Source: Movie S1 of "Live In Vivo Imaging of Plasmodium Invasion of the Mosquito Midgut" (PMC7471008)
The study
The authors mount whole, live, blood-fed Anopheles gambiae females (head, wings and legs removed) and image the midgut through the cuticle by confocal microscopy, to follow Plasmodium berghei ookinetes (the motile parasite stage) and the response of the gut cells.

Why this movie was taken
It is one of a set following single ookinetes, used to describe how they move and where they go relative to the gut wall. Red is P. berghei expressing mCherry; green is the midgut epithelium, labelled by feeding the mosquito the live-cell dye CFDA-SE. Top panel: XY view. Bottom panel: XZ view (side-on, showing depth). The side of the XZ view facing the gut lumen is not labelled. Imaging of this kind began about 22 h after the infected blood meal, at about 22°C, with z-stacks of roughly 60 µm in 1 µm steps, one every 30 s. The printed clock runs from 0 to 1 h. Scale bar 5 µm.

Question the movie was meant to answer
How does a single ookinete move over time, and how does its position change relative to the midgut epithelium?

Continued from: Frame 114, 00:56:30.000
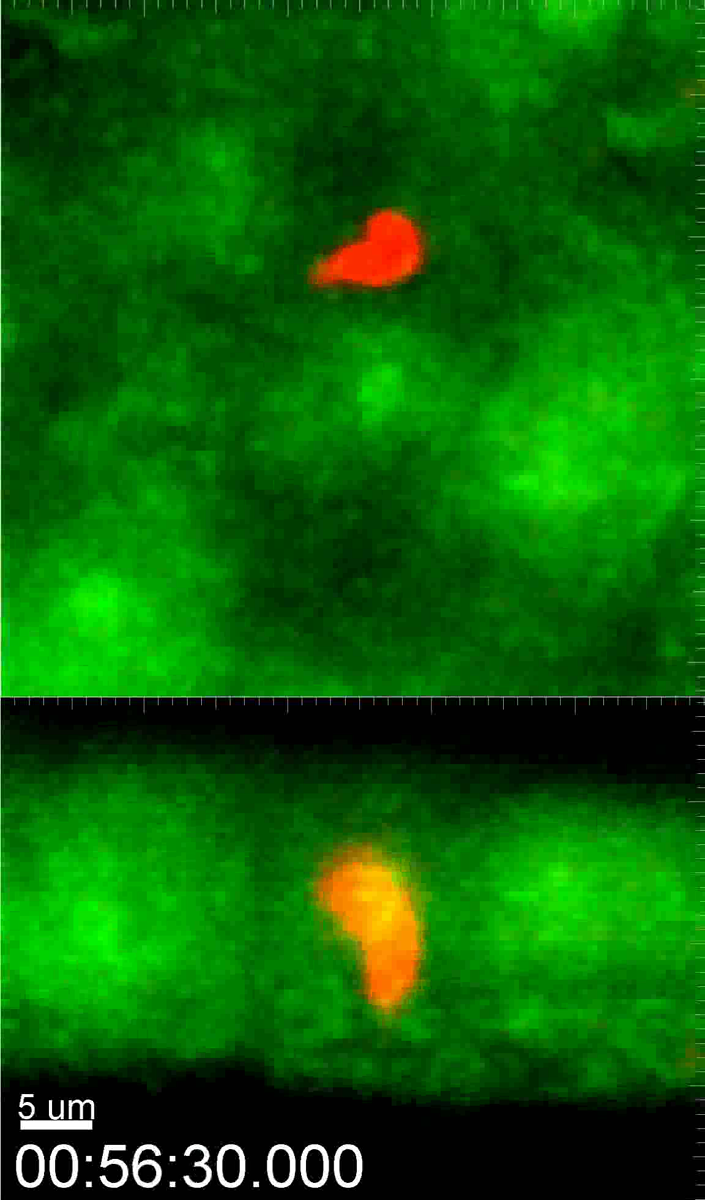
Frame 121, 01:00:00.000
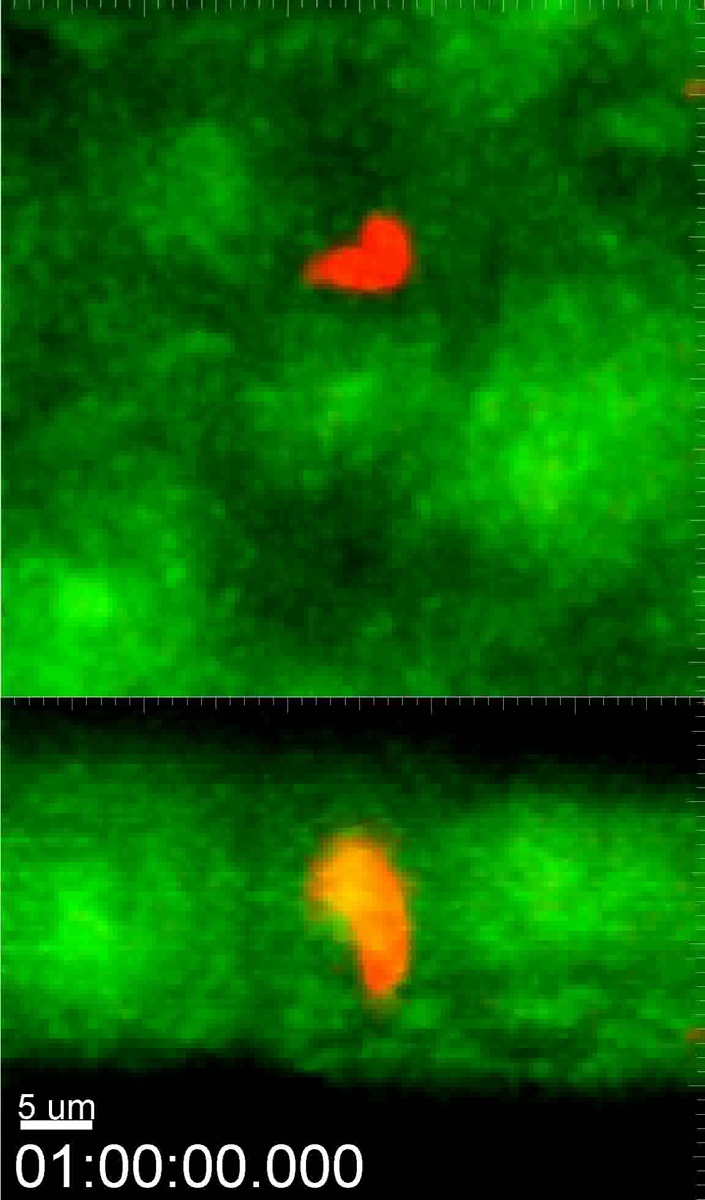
The ookinete ends the hour still held low in the wall, with its pivoting almost stopped. Its shallower end turns only about 5° relative to the deep end in 3.5 min, and the hooked body stays curved. The deep end looks round from above because it is seen nearly end-on, but is narrow in side view. Its tip remains roughly 5 µm from the deep edge of the CFDA-SE signal; its apparent shift of about 1 µm is mostly shared with the wall.

Steady mCherry signal suggests an intact membrane, so this is probably a pause or firm hold rather than lysis. Overall, the parasite alternated circling with fast bursts, went deep and came back three times, then gained lasting depth after about 38:30 without completing a visible crossing. The direction is most likely from lumen toward the basal side, with its tip now probably near the base of the epithelium, although nothing labels that side here. It has not rounded up, and nearby epithelium shows no extrusion.

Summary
*Plasmodium* must leave the blood meal and cross the midgut epithelium to form an oocyst. From other work, the ookinete does this by gliding, with an actin-myosin motor pulling on secreted adhesins. Here one mCherry-expressing ookinete began mostly outside the CFDA-SE-labelled layer, touching what is most likely its luminal face. It tilted steeply by 7:30, then entered in a burst of about 17-23 µm/min, reaching the deep side of the bright band by 10:30, and was back at the same face by about 12:00. It circled there, turning in one sense about once every 2 min, until about 24 min, dipped inward at 24-26 min, and then turned only slowly until 33 min. At 34-36 min it straightened and plunged again, at roughly 12-23 µm/min, but one end came back near the face. After looping beside a bright epithelial patch it went deeper from 38:30, and by 39-41:30 its whole body had left the face. It then stalled, pivoting ever more slowly about its deep end until 60 min. The epithelium drifted about 17 µm laterally over the hour, and several µm in depth, but showed no visible extrusion.

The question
The movie answers the question largely, but not to the end of the crossing. It clearly shows intermittent movement: circling alternates with bursts, and failed excursions precede lasting entry. Position also changes clearly. At 0 min most of the parasite projects beyond the labelled layer; at 15 min it lies curled near that face; at 36 min it stands upright with one end near the face. At 49 and 60 min it is embedded, its upper end about 4-5 µm below the face and its deep tip about 16-17 µm below, just into the dim streaked zone and still roughly 5 µm short of the opposite edge of the dye. Depths are approximate because of axial blur. The lumen side is not marked here, but the same study's side views place lumen-only ookinetes and bulging invaded cells on the side where this parasite started. Travel from lumen toward the basal side is therefore the likely direction. No completed crossing is seen.

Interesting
1. The ookinete was curled while circling and straight during both fast bursts, but uncurling at 48-49 min led nowhere. Straightening may help traction without being sufficient. In other work, ookinetes circle on soft gels and move straighter on stiff ones (PMC8033522), so the switch could reflect what the parasite is gripping. Confidence is low to moderate. Test: measure curvature against drift-corrected 3D speed in many parasites, and in gliding mutants.

2. During the stall, the deep end stayed fixed while the shallower end swept about 80°, then 25-30°, then 5° over successive intervals. Firm adhesion, a tight passage or a barrier such as the basal lamina could hold it, with the motor weakening. The pivot is fairly certain; its cause is not. Test: label apical-complex, basal-lamina and muscle markers, and film for longer.

3. The deepest advance ended in a dimmer zone between bright CFDA-SE patches, with no visible cell loss nearby. This could be a route between cells, or an invaded cell whose extrusion comes later. Confidence is low because borders are unmarked. Test: use membrane or junction markers with a cell-death reporter, followed for hours.

